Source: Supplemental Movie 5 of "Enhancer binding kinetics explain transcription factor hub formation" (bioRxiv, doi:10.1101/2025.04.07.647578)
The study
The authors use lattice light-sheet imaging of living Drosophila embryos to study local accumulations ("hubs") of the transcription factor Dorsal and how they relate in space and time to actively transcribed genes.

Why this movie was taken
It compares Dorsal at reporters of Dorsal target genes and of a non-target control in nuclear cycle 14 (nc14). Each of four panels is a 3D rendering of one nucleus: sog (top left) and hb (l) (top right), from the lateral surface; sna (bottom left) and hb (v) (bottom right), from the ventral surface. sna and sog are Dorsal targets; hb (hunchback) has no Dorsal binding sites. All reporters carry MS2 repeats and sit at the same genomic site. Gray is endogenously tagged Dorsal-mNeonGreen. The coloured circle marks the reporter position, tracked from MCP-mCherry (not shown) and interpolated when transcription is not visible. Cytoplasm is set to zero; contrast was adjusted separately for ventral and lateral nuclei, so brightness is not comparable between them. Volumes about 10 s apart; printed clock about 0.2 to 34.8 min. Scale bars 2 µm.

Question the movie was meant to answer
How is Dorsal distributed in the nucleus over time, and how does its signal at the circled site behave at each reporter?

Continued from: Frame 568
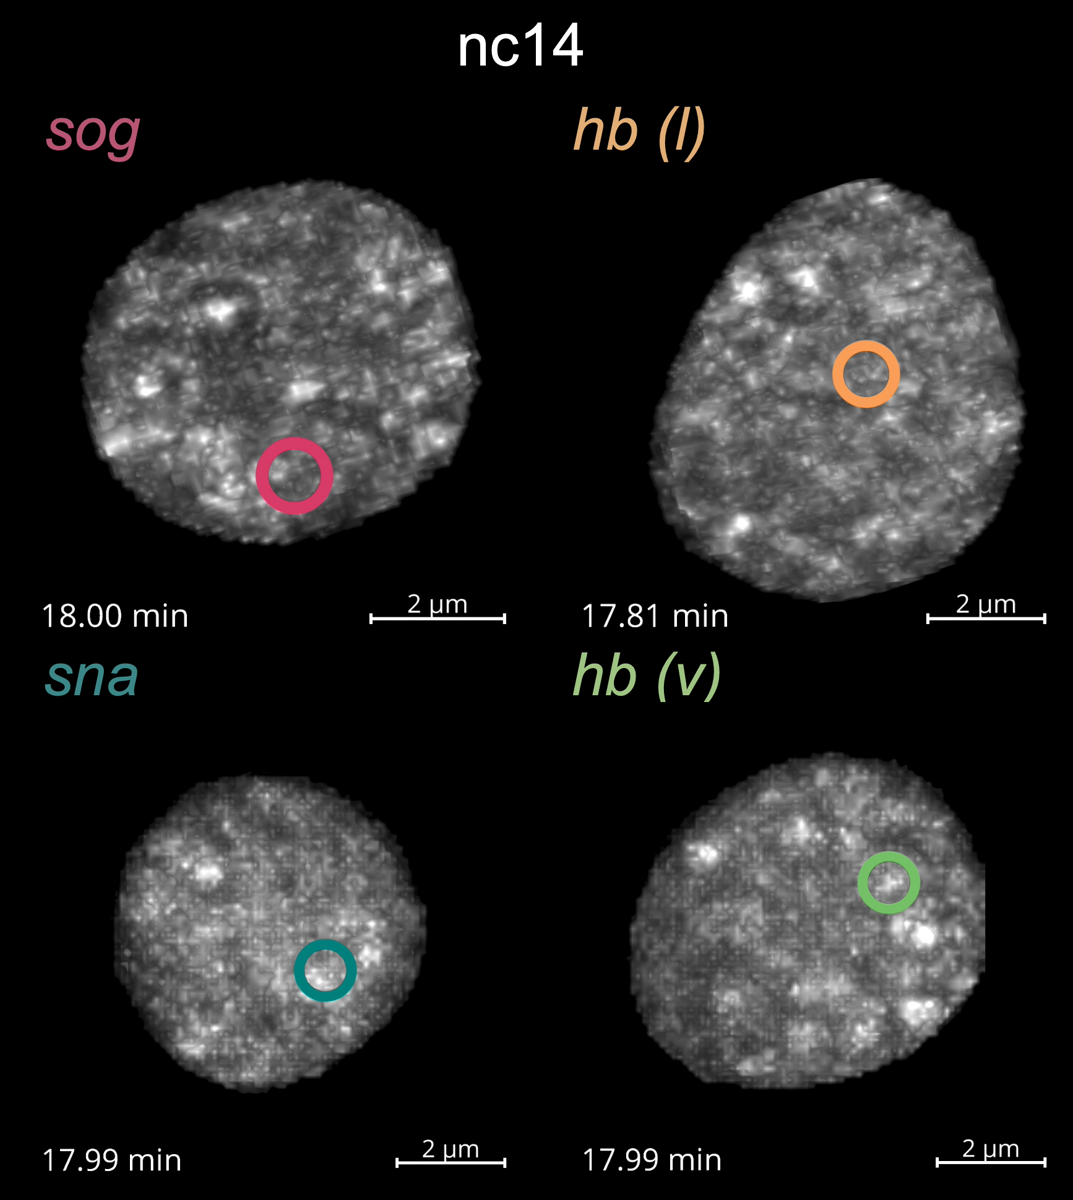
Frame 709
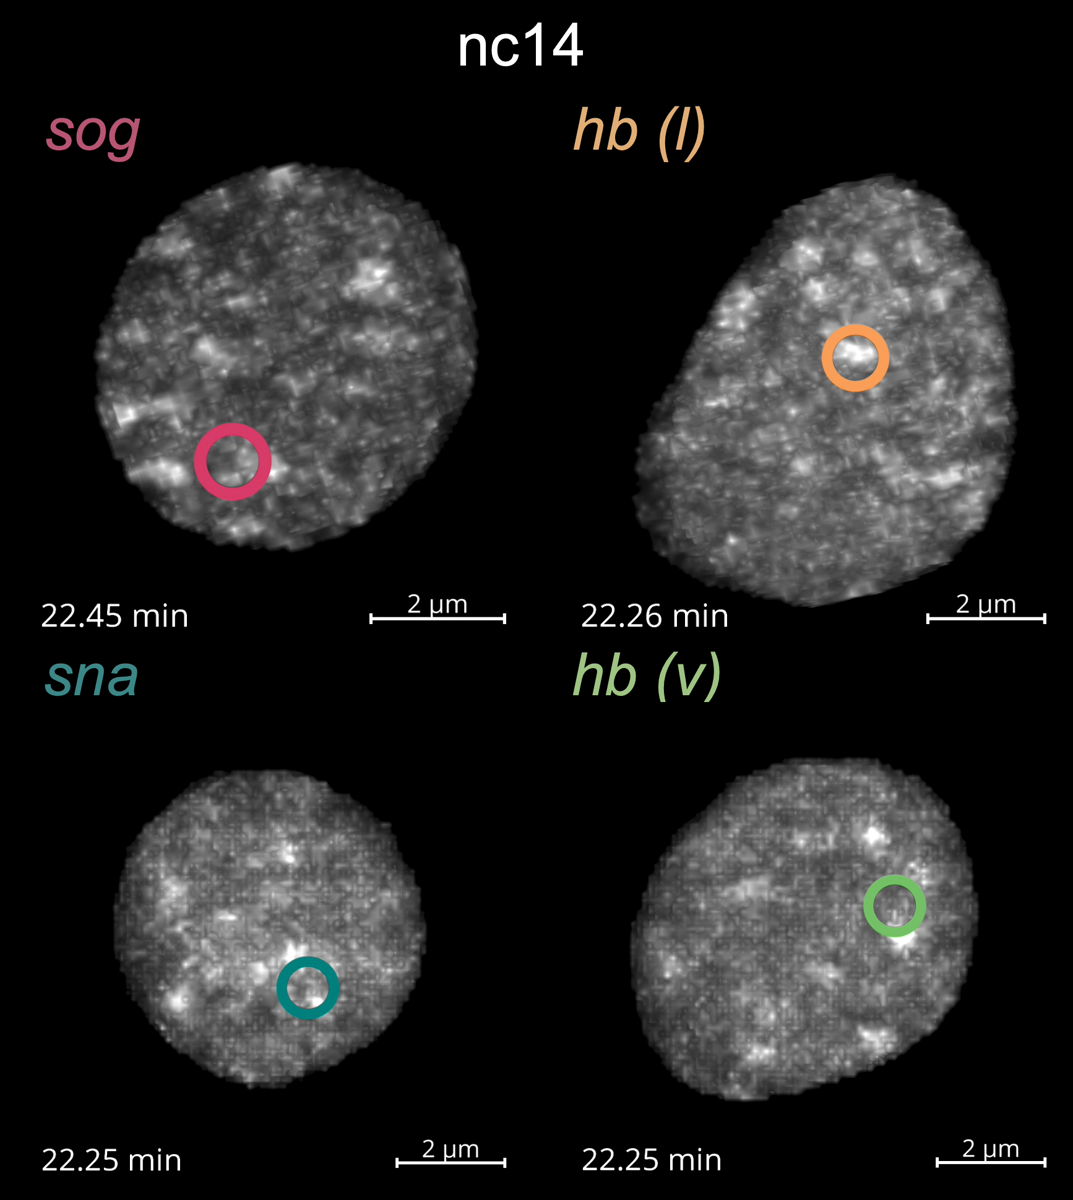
Dorsal stays at the sna reporter through these four minutes. From 18.58 min every successive volume is brighter there than most of the nucleus, with peaks at 20.12, 20.90 and 21.29 min, so its association is now near-continuous rather than a series of visits. This continues the phase begun around 14 min and fits constant rebinding at the enhancer.

Dorsal is also at the sog reporter more often than not. The site is near nucleoplasmic level at 18.58 min, then keeps moderate signal through most volumes, gains strong signal on its interior-facing side at 20.13 min and is brightest from 20.71 to 21.10 min, with another rise at 21.48 min. Compared with sna the signal is patchier and less centred.

The lateral control shows its brightest encounter, but only for a single volume: hb (l) is near nucleoplasmic level at 22.06 min, contains an intense focus at 22.26 min and has lost it by the next volume, so duration separates it from the targets better than brightness does. Beside hb (v), an accumulation persists 0.6–0.9 µm away on the same flank for most of this interval, along the margin rather than toward the interior, while the gene brightens only briefly. The hb (v) path is probably interpolated from about 18.4 min. The patch may mark a neighbouring locus that collects Dorsal.

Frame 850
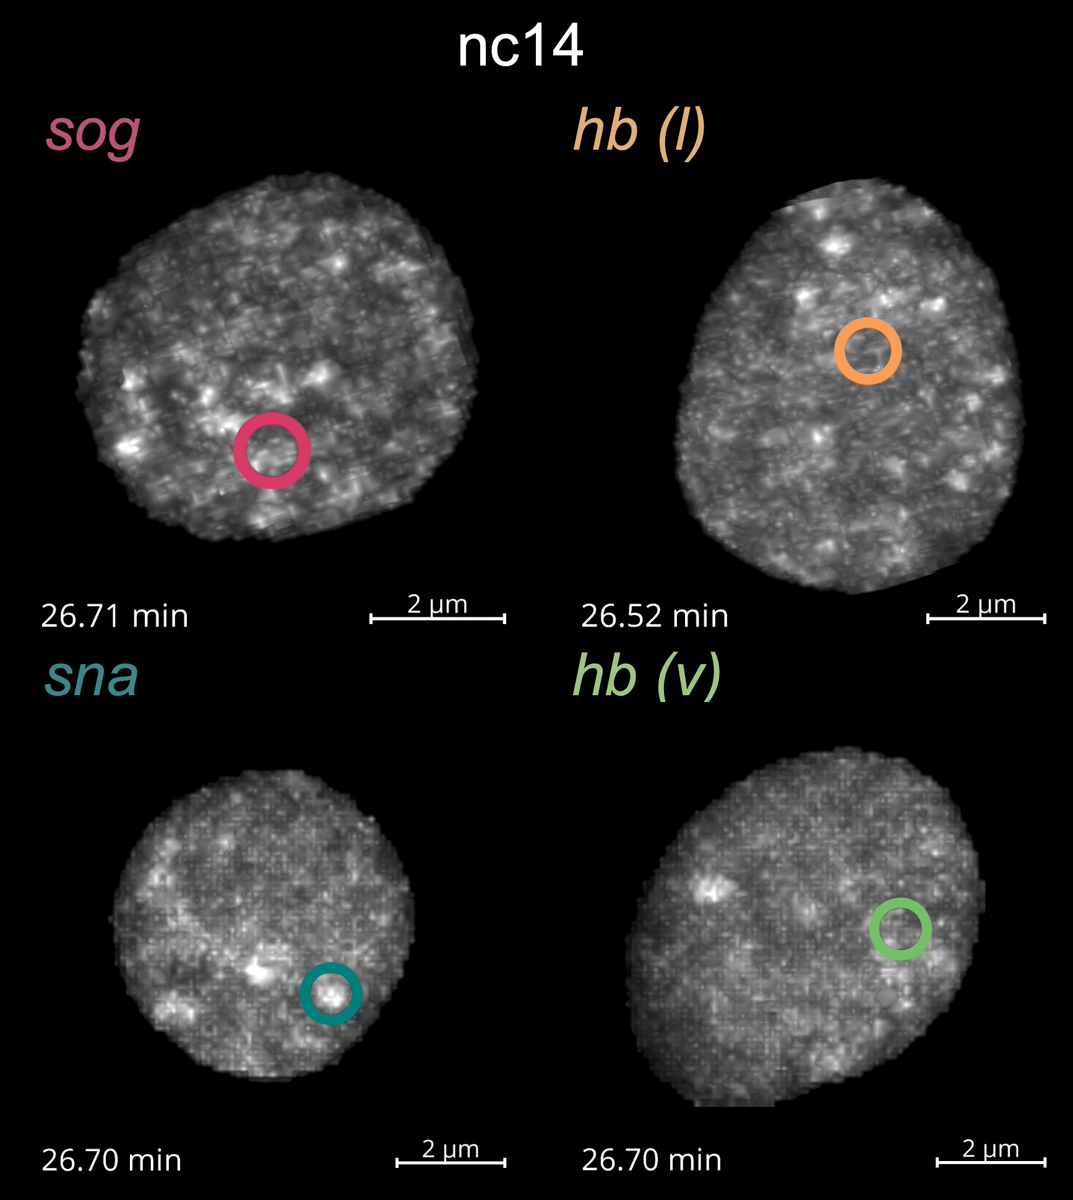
Dorsal reaches its highest level at the sna reporter and stays associated throughout. It brightens at 22.65 min, lies on one side of the site at 23.03 min, fills it intensely at 23.61–23.80 min, falls to moderate levels around 24.6 and 25.5 min without leaving, then regathers to fill it at 25.93 min and forms a compact, central focus at 26.52–26.70 min. Dorsal probably keeps rebinding the enhancer's clustered sites. A similar accumulation about 1.3 µm away may mark another binding locus. Over the same minutes the companion MCP recording shows weaker transcription than early in nc14, so heavier Dorsal does not mean stronger output.

The sog reporter receives two of its stronger visits: Dorsal gathers in the site at 24.00–24.19 min, is low at 24.58 min, then rises from 24.97 min and stays high to 26.13 min, brightest at 25.94 min. It falls by 26.32 min and is moderate to bright at 26.71 min.

The controls sharpen the contrast. The intense hb (l) focus does not recur, and the site is mostly near nucleoplasmic level, rising only in single volumes at 25.36 and 26.32 min. Dorsal beside hb (v) is bright at 23.80 min but weak by 26.70 min, without settling on the gene, whose position is probably interpolated here.

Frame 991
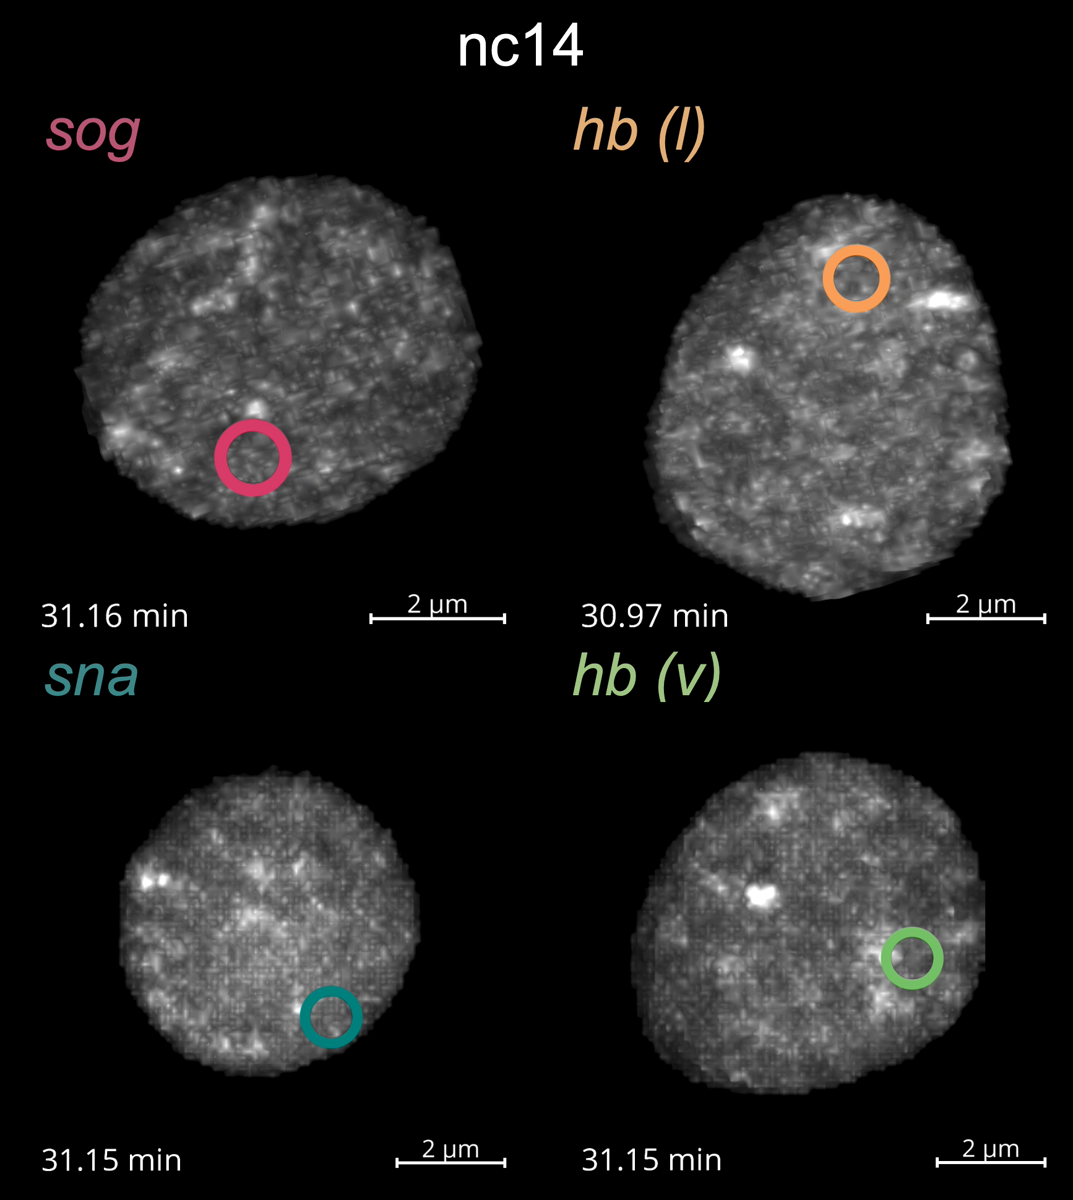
Dorsal abruptly leaves the sna reporter, ending an association of nearly 13 min: the strong focus at 26.70 min is gone in the next volume, 26.90 min. Weaker signal returns within or along the interior-facing side at 27.48–27.68, 28.45, 28.83 and 29.60 min, then the site is near nucleoplasmic level at 30.38 and 31.15 min. In the companion MCP recording the transcription spot outlasts the drop by under a minute and is gone by about 28 min. Loss of Dorsal may have let transcription lapse, or both may follow a change at the enhancer; after 28 min the site is interpolated, so later dimness is weak evidence.

At sog, a large accumulation sits just interior to the gene at 27.48 min without filling it, and small foci appear within the site at 28.45–28.65 min. It is low by 29.03 min, has signal at its edge at 30.39 min and is dim at 31.16 min beside another focus.

Dorsal reaches the edge of hb (v) at 28.83 min and stays within the site from 29.60 to about 31.0 min, intense and central at 29.80 min, the control's strongest encounter. That path is probably interpolated, so a Dorsal-rich neighbour may have crossed the estimated position. The hb (l) site moves over 1 µm toward the margin by 27.29 min and then follows a smooth, probably interpolated path, with modest signal in a few volumes.

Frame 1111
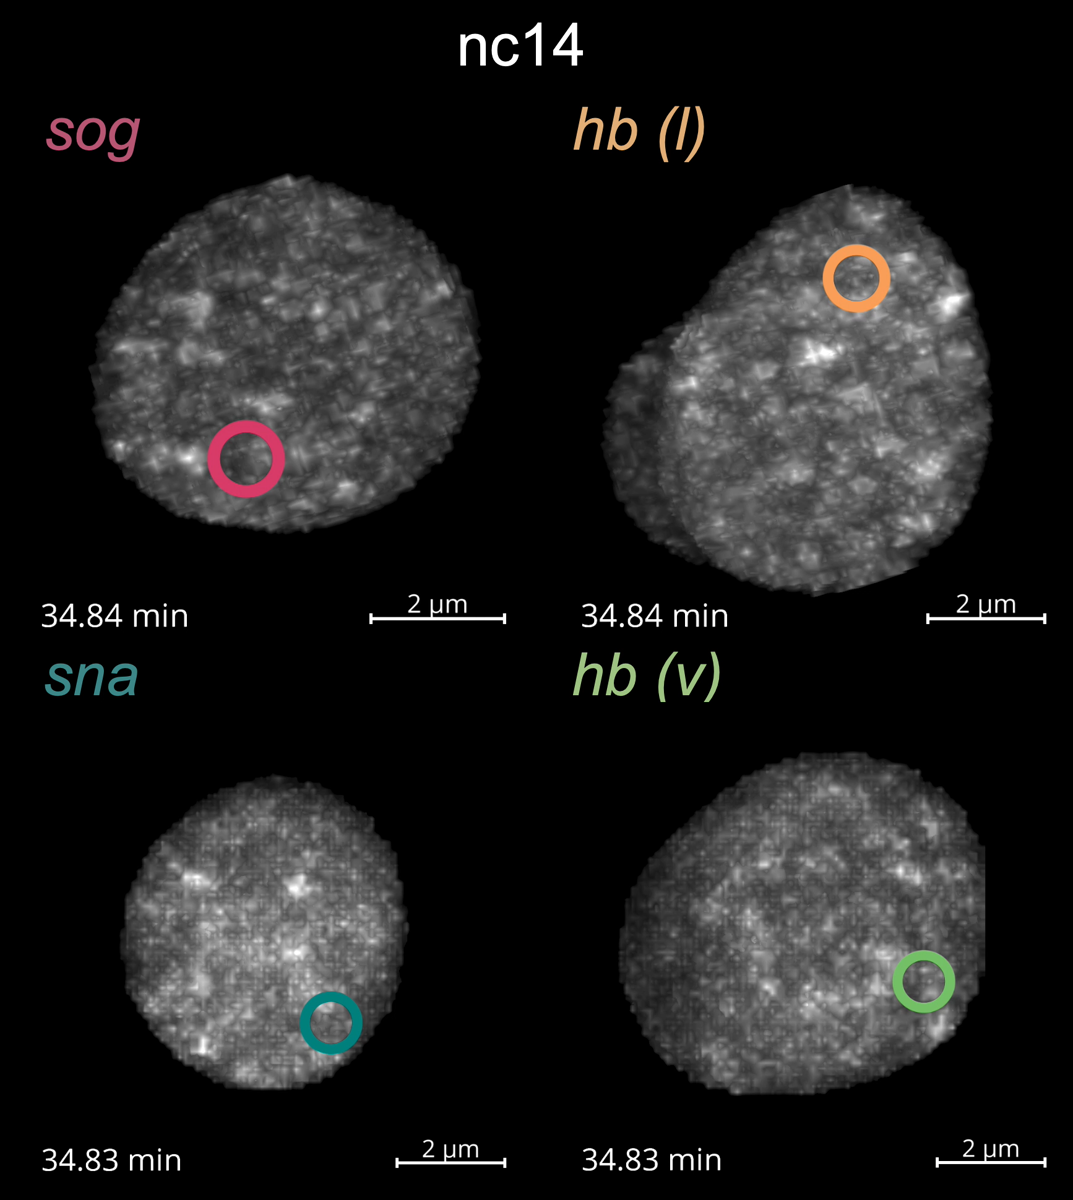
Dorsal stays away from the sna reporter's estimated position through the end of the movie: the site remains near nucleoplasmic level apart from small foci at its interior-facing edge around 31.5 and 32.5 min, even as bright patches form elsewhere in that nucleus. The companion MCP recording shows no transcription spot there, so the gene appears silent as well as without a cluster.

The sog reporter is mostly dim from 31.74 to 33.87 min despite nearby foci, receives a small Dorsal focus at 34.26–34.45 min, and is dim again by 34.84 min beside another patch. Its late contacts are therefore brief and weak.

The controls keep meeting Dorsal too. Signal builds in hb (l) from about 31.9 min, peaks as an intense focus at 32.32 min and is gone by 32.71 min. At hb (v), Dorsal recurs along the interior-facing side, mostly outside the site. All four sites follow smooth paths through most of this interval, as expected when transcription is not visible and positions are interpolated, so bright or dim signal here says less about the genes than it did mid-cycle.

Dorsal also looks dimmer and more even across the lateral and hb (v) nuclei than early in nc14; bleaching and the deepening of nuclei could contribute. The dim lobe on the hb (l) nucleus probably reflects masking of adjacent material.

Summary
Dorsal enters nuclei where Toll signalling has released it from Cactus (known from other work [PMC11330768]) and spreads unevenly there, probably through brief binding to accessible chromatin. All four nuclei contain patches from the first volume. Most rearrange within tens of seconds, faster in lateral than ventral nuclei, and over the movie Dorsal becomes dimmer and more even in all but the sna nucleus, where patch contrast changes little.

Dorsal visits sog throughout mid-cycle: early on-off foci from about 1.9 min, half a minute from 3.68 min, longer stays around 7.2–7.7 and 10.8–12.0 min, its strongest focus at 14.1–14.5 min, and further highs near 20.9, 24.2 and 25.9 min. At sna, single foci appear at 4.26 and 5.03 min, then Dorsal is present in nearly every volume from about 14 to 26.7 min and drops within one volume. Dorsal also meets hb: hb (l) mostly for single volumes, hb (v) often and brightly.

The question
The movie answers this partly. Dorsal is patchy and dynamic in every nucleus, and its signal at each reporter fluctuates. Laterally, while positions look directly tracked, sog averages about 1.34 times the typical nuclear signal and hb (l) about 1.17, no more than other places equally far from the margin. Ventrally, sna averages 1.53 from 14 to 26.8 min and is near-continuous, but hb (v) averages about 1.35 in the two periods when it appears tracked (about 1.5–5.5 and 14–18 min) and sna only 1.2 from 4 to 14 min. Persistence, rather than peak brightness, separates sna from its control. The bright contacts at hb (v) at 29.60–30.38 min and hb (l) at 32.32 min fall on probably interpolated positions; hb (l) at 22.26 min lasted one volume. One nucleus per reporter and depth overlap prevent a general claim.

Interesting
1. A Dorsal accumulation stays 0.6–0.9 µm from hb (v) for much of 11–28 min, on the flank along the margin, while most of that nucleus's pattern turns over. A nearby endogenous locus may collect Dorsal. Confidence is low to moderate, because the gene's position is interpolated for much of this time. Labelling the reporter DNA and candidate neighbouring loci would test this.

2. Dorsal at sna does not track transcription strength. A companion MCP recording follows the same path as this reporter (though captioned sog), so it is almost certainly the same nucleus. Transcription appears at 4.45 min, one volume after the first Dorsal focus, is strongest around 6–10 min when Dorsal is modest, weakens during the heavy Dorsal phase, and ends by about 28 min, shortly after Dorsal leaves. Dorsal may permit rather than set output, and repression by Snail of its own gene [PMC12135202] could lower output late if this reporter responds to it. An endogenous sna nucleus in another of the study's movies shows a similar long phase, about 5–22 min, but a second sna reporter nucleus is more intermittent. Confidence is moderate for this nucleus, low in general. Many aligned traces, with mutated Dorsal sites, would test it.

3. Nuclei widen early and deepen later. The sog nucleus widens from 4.9 to about 6 µm by 5 min and then holds, while the imaged depth of the sna nucleus in the companion side view grows from about 3.5 to 11.5 µm. Import and decompaction probably drive the first phase and cellularization-stage elongation the second. Deeper nuclei place more Dorsal in front of and behind each gene, so chance overlap should rise late. Confidence in widening is moderate, because masks could contribute. Single-plane measurements around each locus, with a nuclear-envelope marker, would test this.

